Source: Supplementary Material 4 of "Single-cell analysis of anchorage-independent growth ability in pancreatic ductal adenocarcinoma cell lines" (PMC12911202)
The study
The authors place single cells from eight human pancreatic ductal adenocarcinoma (PDAC) lines, five epithelial-type (PK-8, PK-45P, PK-59, PK-1, T3M-4) and three mesenchymal-type (PANC-1, KP4, MIA PaCa-2), in non-adhesive microwells and follow each cell by time-lapse imaging.

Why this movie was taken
It appears to be one of the time-lapse recordings used to follow cells in their wells. The caption and frames do not name the cell line, so which line is shown is uncertain. Wells are 50 µm in diameter and depth, coated with MPC polymer to prevent attachment, with holes at the bottom; cells share medium but are separated by the well walls. The view is a single greyscale panel, apparently transmitted light; no fluorescent marker is described. Imaging used a 10x objective, one image every 15 min; the printed clock runs from 0h00m to 61h00m. No scale bar is visible. Wells that a cell left or entered during filming were excluded from the paper's counts.

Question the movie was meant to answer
What does each isolated cell do over about 60 h without attachment, and does the number of cells in its well change?

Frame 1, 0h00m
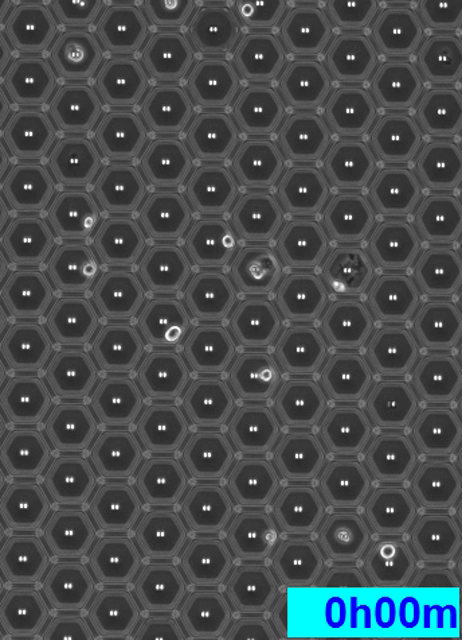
These are single pancreatic cancer cells deprived of the two contacts that epithelial cells usually rely on: matrix and neighbours. In adherent epithelia, integrins bound to matrix signal through FAK and Src to ERK and Akt, which supports survival and entry into S phase; cadherin junctions can add survival signals. Losing attachment normally causes cell-cycle arrest or anoikis, a form of apoptosis. Most PDAC carries mutant KRAS, which can partly replace integrin signalling, but cells differ in how well they cope. Here the MPC coating denies integrins a foothold, the walls keep cells from aggregating, and shared medium still carries nutrients and secreted factors. The coming 60 h therefore test whether each cell divides, idles or dies.

At the start, most wells are empty, showing only the paired bright spots that probably mark the bottom holes, and roughly a dozen hold a cell or cell-like body. Several cells are smooth, rounded and sharply refractile, as expected of intact, unspread cells whose cortical tension is unopposed by adhesion. One is larger and oval; it could be deformed, or preparing to divide, and a single frame cannot say. A few bodies look granular and irregular, some beside dark material, so they may be damaged or already dying.

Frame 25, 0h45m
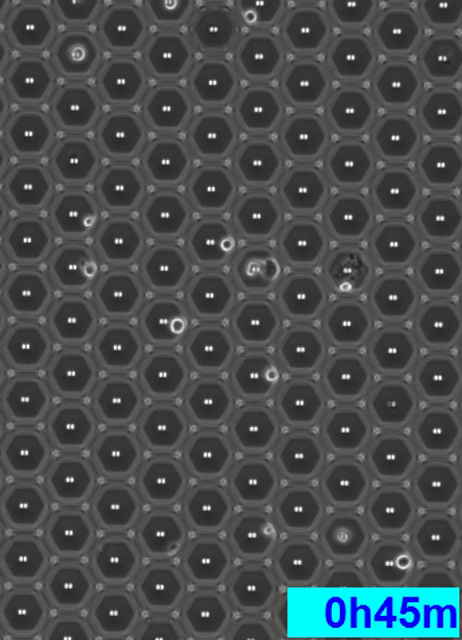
The isolated cells keep remodelling their surfaces without any foothold, and none visibly divides in these 45 min. The large oval cell becomes round within the first 15 min and stays single, so its elongation was a passing deformation rather than a division under way; whether it is approaching mitosis remains open. The large cell low in the array does the reverse and recovers: it turns slightly oval, bulges to one side, then rounds up again beside the wall. Such reversible shape change probably reflects actomyosin tension, perhaps with local blebbing where the membrane yields, and suggests a live cortex. Intact cells also shift within their wells, but drift in the medium could explain this as well as motility.

A faint, dark body appears in a previously empty well by 0h15m, probably drifting debris or a damaged cell, since nothing there could have divided. The granular bodies look somewhat smoother, but focus has changed, so this is not evidence of recovery.

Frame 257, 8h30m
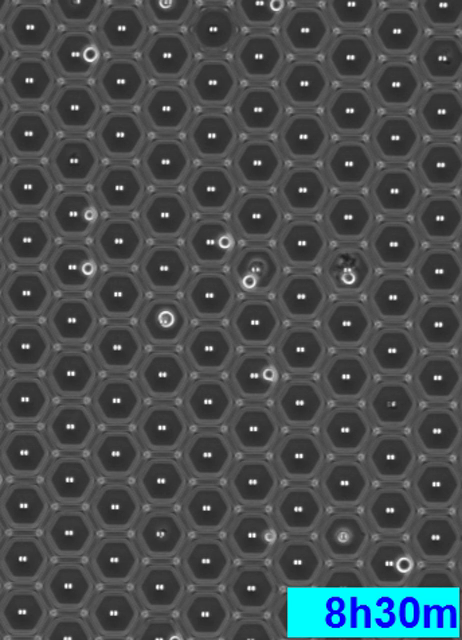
The isolated cells stay single and mostly intact through 8h30m, with no division and no clear new death. That is not yet evidence of arrest: PDAC cell cycles usually take about a day or longer, and anoikis often takes many hours, so these cells may simply be progressing through interphase.

The clearest change is in the mid-array well with granular, two-part contents. By 2h00m it holds a smooth, refractile cell beside a fading dark body; by 3h15m the cell has moved to the lower wall, where it stays. The companion is probably debris or a lysed cell's remnant, so the first note was too pessimistic about that well. The cell in the debris-filled well also looks rounder by 8h30m.

The upper-left cell sits over the bottom holes until 6h45m, then lies sharply outlined beside them from 7h00m; the large central cell makes the opposite move between 7h30m and 8h30m. Such displacements, completed between successive images, could come from cortical activity or medium flow, and the holes' bright spots can mimic internal granules.

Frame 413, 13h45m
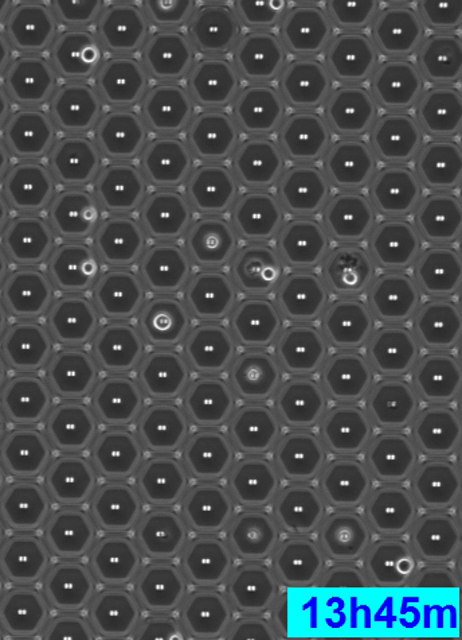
The isolated cells are still neither dividing nor clearly dying at 13h45m; each occupied well keeps its cell count, and none shows sustained blebbing or fragmentation. Surviving this long suggests they tolerate early loss of adhesion, perhaps through KRAS-driven survival signalling, but it cannot separate slow cycling from arrest.

What changes is position. Three cells that had rested beside a wall come to lie over the bottom holes, at about 11h00m, 11h30m and 13h00m, each after hours near one wall. In the well with the remnant, the cell shifts along the wall to the opposite side between 11h45m and 12h45m, and the remnant is displaced too. Such easy movement fits cells with no firm adhesion. The staggered timing argues against one array-wide current, but local flow or cortical activity could each do this.

The relocated cells look granular and lose brightness as soon as they sit over the holes, so the first note's reading of granularity as possible damage is weak: optics or focus may explain it.

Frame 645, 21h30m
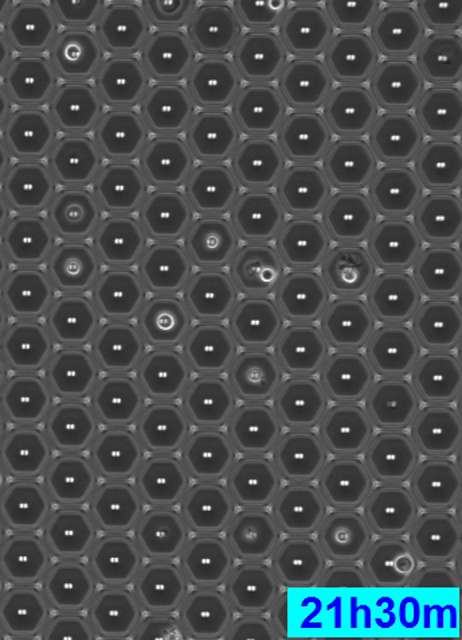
Loss of normal cell structure now begins in several wells, hours before any cell divides. A cell at the top edge spreads, loses its bright rim from about 14h15m and is a wide, dim outline by 17h00m. The small cell low in the array turns from a compact body over the holes into an irregular granular cluster from about 14h15m and never rounds up again in this interval. At the bottom edge a cell that is smooth at 20h30m is lobed and granular from 21h00m to 21h30m. Rim loss with widening suggests swelling and failing membrane integrity; lobing and granularity fit apoptotic blebbing, as in anoikis. No viability marker reports either, and two of these cells are cut by the image border.

The large cell low in the array keeps its round outline, but its smooth dark interior turns mottled at about 19h00m and its rim dims afterwards. It may be swelling or blebbing over its whole surface.

The three cells along the left side leave their walls and settle over the holes by about 14h15m, 15h15m and 16h30m, and remain there or close by. With most other cells now over the holes, a shared inward bias, perhaps gravity on a sloping floor or flow through the holes, seems likelier than independent motility. The absence of division at 21h30m still cannot distinguish arrest from a long cycle.

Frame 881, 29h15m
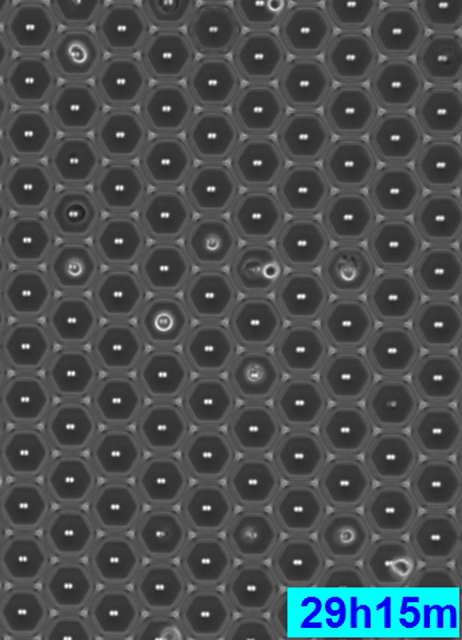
One isolated cell divides without attachment. The upper-left cell is a single round body through 23h45m and two touching, smaller round bodies at 24h00m, with nothing seen entering its well. The split falls within one 15 min interval, as expected of mitosis and furrowing. Earlier quiet in this cell was therefore cycle progression: either oncogenic KRAS, say, replaced integrin input to ERK and cyclin D, or the cell had already passed the restriction point when it was detached. By 25h30m the pair shares one smooth outline and becomes oval, probably daughters compacting through cadherin contacts. An unfinished abscission could look the same: in other cells held in suspension, cytokinesis can stall at the midbody and leave two-lobed cells (PMC3741384).

Elsewhere fates diverge. The large cell low in the array widens and becomes dim and irregular until about 27h30m, then contracts at 28h00m into a smaller, brighter-rimmed, lobed body with a faint crescent beside it. Contraction weakens the membrane-failure reading and leaves blebbing or an attempted division. The upper cell of the left-hand group fades from about 21h00m and is a dark disc by 23h00m that widens afterwards, suggesting death by swelling, or sinking toward the holes. The bottom-edge cell stays granular until 22h15m but is a large, smooth ring at 22h30m, so its fragmentation is less certain. From about 28h00m the granular mid-array cell also becomes lumpy. Most others remain single.

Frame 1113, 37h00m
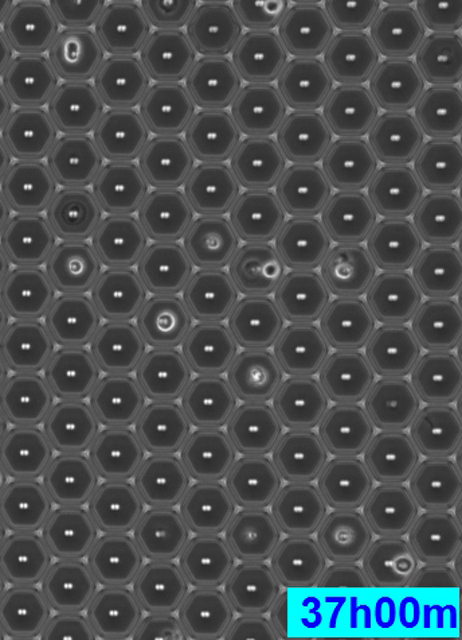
The daughter pair stays together as a small free-floating unit, while the other isolated cells remain single. The upper-left doublet repeatedly changes orientation between 30h30m and 37h00m, moving on and off the holes as one body. It is clearly elongated by 37h00m, which may reflect growth or a changed viewing angle. Turning together fits daughters joined by cadherins or an unfinished midbody; no second division is visible, as expected about 13 h after the first.

The large cell low in the array is lobed until about 33h00m, then rounds into a single sharp-rimmed body by 37h00m. This favours reversible blebbing over a completed division, though failed cytokinesis remains possible. The granular cell near the middle keeps changing its lumpy outline without clearly breaking apart, probably through cortical blebbing.

The dark left-hand cell does not recover its refractile rim over these 8 h, strengthening the case for death. The bottom-edge cell also dims by 37h00m, consistent with lysis, although sinking out of focus could look similar.

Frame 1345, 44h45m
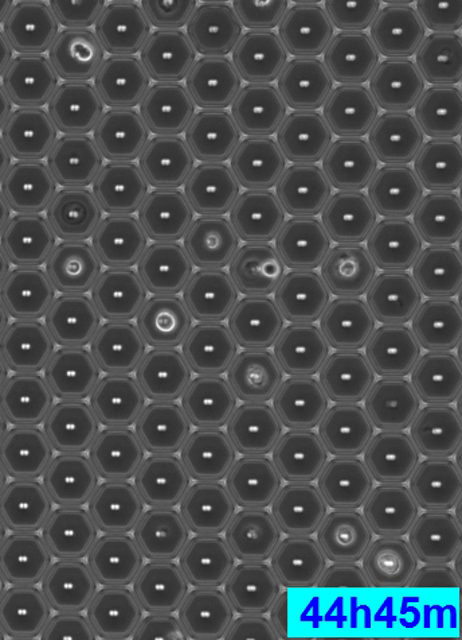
No isolated cell clearly divides over these 8 h, and surface remodelling dominates. The large cell low in the array loses its sharp rim by 39h30m and is mottled with several bright and dark patches from 40h15m to 41h30m while still beside the wall. It then moves over the holes between 41h30m and 42h00m and becomes a broad, dim, lobed body by 44h45m. The mottling precedes the move, so it is not produced by the holes; it fits renewed blebbing over the whole surface or a failed division. No two separate daughters are resolved; early apoptosis is also possible.

The upper-left pair keeps tumbling as one oval unit, so its cohesion has lasted about 20 h, with no second division yet. The small cell above the mid-array remnant bulges to one side between about 40h30m and 41h30m but is compact again by 43h30m, and the large central cell briefly deforms at 43h30m before rounding. Such reversals are probably cortical contraction and relaxation. They suggest living cells that persist without increasing in number, though arrest remains unproven.

The rimmed cell at the top edge also settles over its holes at about 41h00m. At the bottom edge the cell fades out of view at 38-40 h and irregular material returns from 41h00m, so it may have moved rather than vanished. The dark left-hand cell still shows no recovery.

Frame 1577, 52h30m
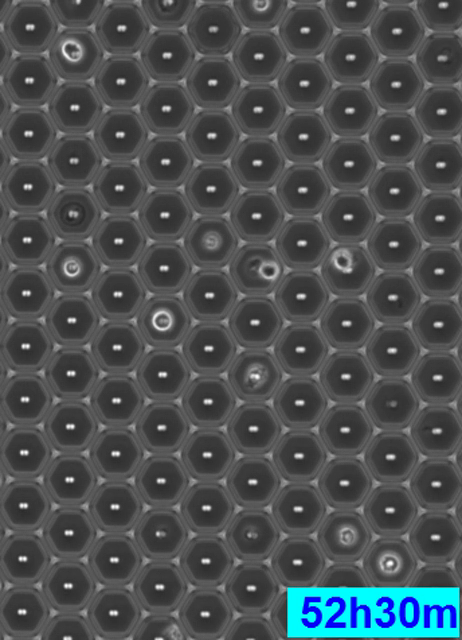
The upper-left daughters now separate visibly into two rounded bodies, about 24 h after their division. Their interiors are already distinct at 46h15m, and from 47h30m to 48h30m they form two crisp spheres with a bright line between them; by 50h00m they are a smooth oval again. The two spheres stay distinct while the pair lies in several orientations, so viewing angle alone is unlikely. Both cells probably round up and loosen their contact for an hour or more, either through raised cortical tension or because they are approaching another mitosis. No third body is resolved, so a second division is possible but not shown.

The large cell low in the array again recovers from deformation. Its broad, lobed body narrows through a dim, granular stage at 47h15m into a compact round cell from about 50h00m, with brief irregularity at 51h30m. Repeated recovery argues against early apoptosis and fits cortical contraction with blebbing; failed cytokinesis remains possible, since nuclei are not visible.

The cell in the debris-filled well, where little debris is left, leaves the holes for the wall by 47h00m and stays there, still rimmed, so settling over the holes is reversible. The neighbour of the large low cell is uneven at 50h15m and 51h00m, perhaps blebbing. The dark left-hand cell shows no recovery, and the bottom-edge cell is again a granular cluster, keeping fragmentation plausible.

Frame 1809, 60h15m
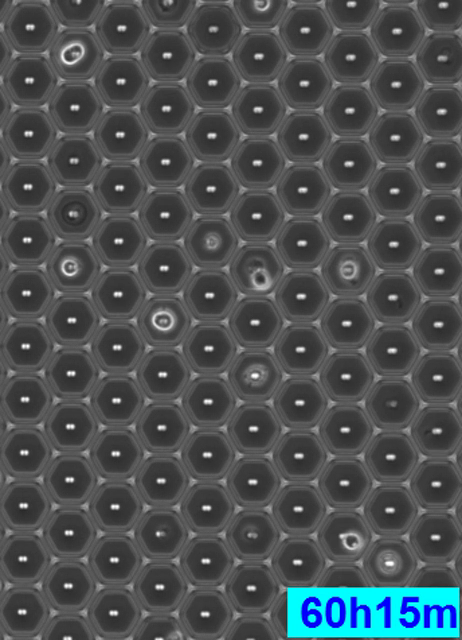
After about 60 h without attachment, survival, growth and division have largely separated. Several cells that have not visibly divided are larger than in their first hours: the large central cell and the lower left-hand cell have gained roughly a third in apparent diameter, an approximate figure because focus drifts. If real, this means biosynthesis continued while division did not. Arrested tumour cells can do this elsewhere: HT-1080 cells stopped by p21 keep growing in size (PMC2815749). PDAC lines in adherent culture typically double in about one to two days, so in these cells arrest or a strongly lengthened cycle is now likelier than ordinary interphase, although starting cycle stage is unknown.

The upper-left daughters keep tumbling as one unit, with a waist at 56h15m and an oval outline at 60h15m. Their shared outline is about a third larger than soon after division. From 54h00m thin bright lines sometimes divide the interior into more than two dark fields. Three or four compacted cells would explain this, as would folds or vacuoles in two enlarged daughters; no extra cell stands free.

The cell beside the mid-array remnant shifts to the lower wall at 52h45m, and its rim becomes thick and uneven, probably through blebbing or early damage. One of the two neighbouring low cells leaves the holes at 60h15m with a sharp rim and a local bulge, probably a bleb. The other dims and loses its rim gradually from about 57h45m, through defocus or failing membrane integrity; earlier recoveries make death uncertain. The dark left-hand cell never recovers, and the bottom-edge cluster fades, consistent with disintegration or movement out of view.

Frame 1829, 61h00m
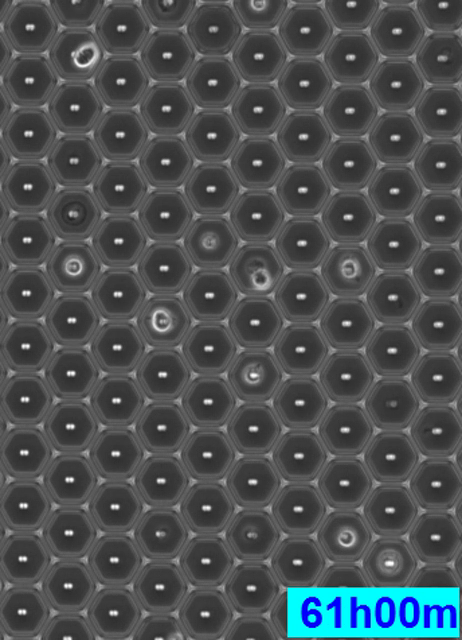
The isolated cells end the recording still reshaping themselves, with no resolved change in cell count in these last 45 min. The low cell that had bulged beside the holes is back over them and round by 60h30m, and keeps its bright rim to 61h00m, which supports a bleb that retracted rather than fragmentation. Blebs in other cells retract over about 1-2 min (PMC4632591), so 15 min sampling would miss most of the cycle. The granular mid-array cell gathers into a rounder body by 60h45m, then turns slightly uneven, and the large central cell distorts on one side. Both probably reflect uneven cortical tension.

The upper-left unit turns and shifts toward the wall as one body. At 60h45m and 61h00m bright ridges split its interior into about three or four dark compartments within one smooth outline, so it may hold more than two cells, but none stands free and nuclei are not visible. The dark left-hand cell and the rimless low neighbour do not recover. Over 61 h, then, detachment was widely survived and only one division is clearly resolved; arrest and slow cycling cannot be separated without cell-cycle or viability markers.

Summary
Isolated PDAC cells here lack matrix and neighbours, so integrin and cadherin inputs to survival and S-phase entry are removed; intrinsic signalling, perhaps from mutant KRAS, must compensate. Most cells survived 61 h, but proliferation was rare. Through 13h45m they mainly rounded up and changed position, and most had settled over the holes by about 16h30m, probably passively. Deterioration then began in a minority: a top-edge cell lost its rim between about 14h15m and 17h00m, a small low cell became a granular cluster from 14h15m and later only a faint remnant, a bottom-edge cell became lobed and granular at 21h00m, and one left-hand cell faded to a dark disc between 21h00m and 23h00m.

The upper-left cell divided between 23h45m and 24h00m; the pair compacted by 25h30m and tumbled as one body until the end. A large low cell turned mottled at about 19h00m, then repeatedly lobed and recovered until 50h00m, and dimmed after 57h45m. Several other cells stayed single, kept deforming and became roughly a third wider, suggesting growth without division.

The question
This movie answers partly. Most isolated cells stay single, rounded and mobile within their wells, while a minority fade. One well goes from one body to two: the upper-left cell is single at 13h45m and 23h45m and double at 24h00m. Without a membrane or nuclear marker, complete abscission is not shown. Whether that well later holds three or four cells is open: its interior is subdivided after 54h00m, but no extra cell stands free. Other wells show no convincing increase; about four probably lose their living cell, though focus changes and the image border limit that judgement. With about a dozen cells and no named line, the movie cannot give a line's growth frequency or separate arrest from slow cycling.

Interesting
The daughter pair forms two crisp spheres at 47h30m-48h30m, about 24 h after the division, then compacts again and later shows several internal compartments. Both daughters may have entered a second, nearly synchronous division. Confidence is low; H2B-fluorescent and membrane reporters would count nuclei and cells. In other suspended cells, repeated cycles with uncompleted cytokinesis make multilobed bodies (PMC3741384), so DNA content and midbody staining would also matter.

The large low cell changes between a broad, mottled body and a compact round one at about 19-28 h and 39-50 h without separating. It may be blebbing, or failing cytokinesis and becoming binucleate, since adhesion helps some cells complete abscission. Confidence is low; the same reporters plus final DNA content would decide.

The left-hand cell turns dark and widens, yet keeps a bounded outline for over 30 h, while the top-edge cell's outline becomes ragged at 23h00m. This could be swelling and membrane failure without classical apoptotic break-up. Confidence is moderate that they changed state and low for the mechanism; propidium iodide, a caspase-3/7 reporter, and caspase or ferroptosis inhibitors would test it.

Dark debris beside one cell is prominent at 0h00m, reduced by 29h15m and hardly visible after about 45 h, while the cell persists and looks larger. It may have taken up material, as KRAS-driven cells can by macropinocytosis, but flow through the holes or dissolution is at least as likely. Labelled debris, cell-free wells and an uptake inhibitor would distinguish these.

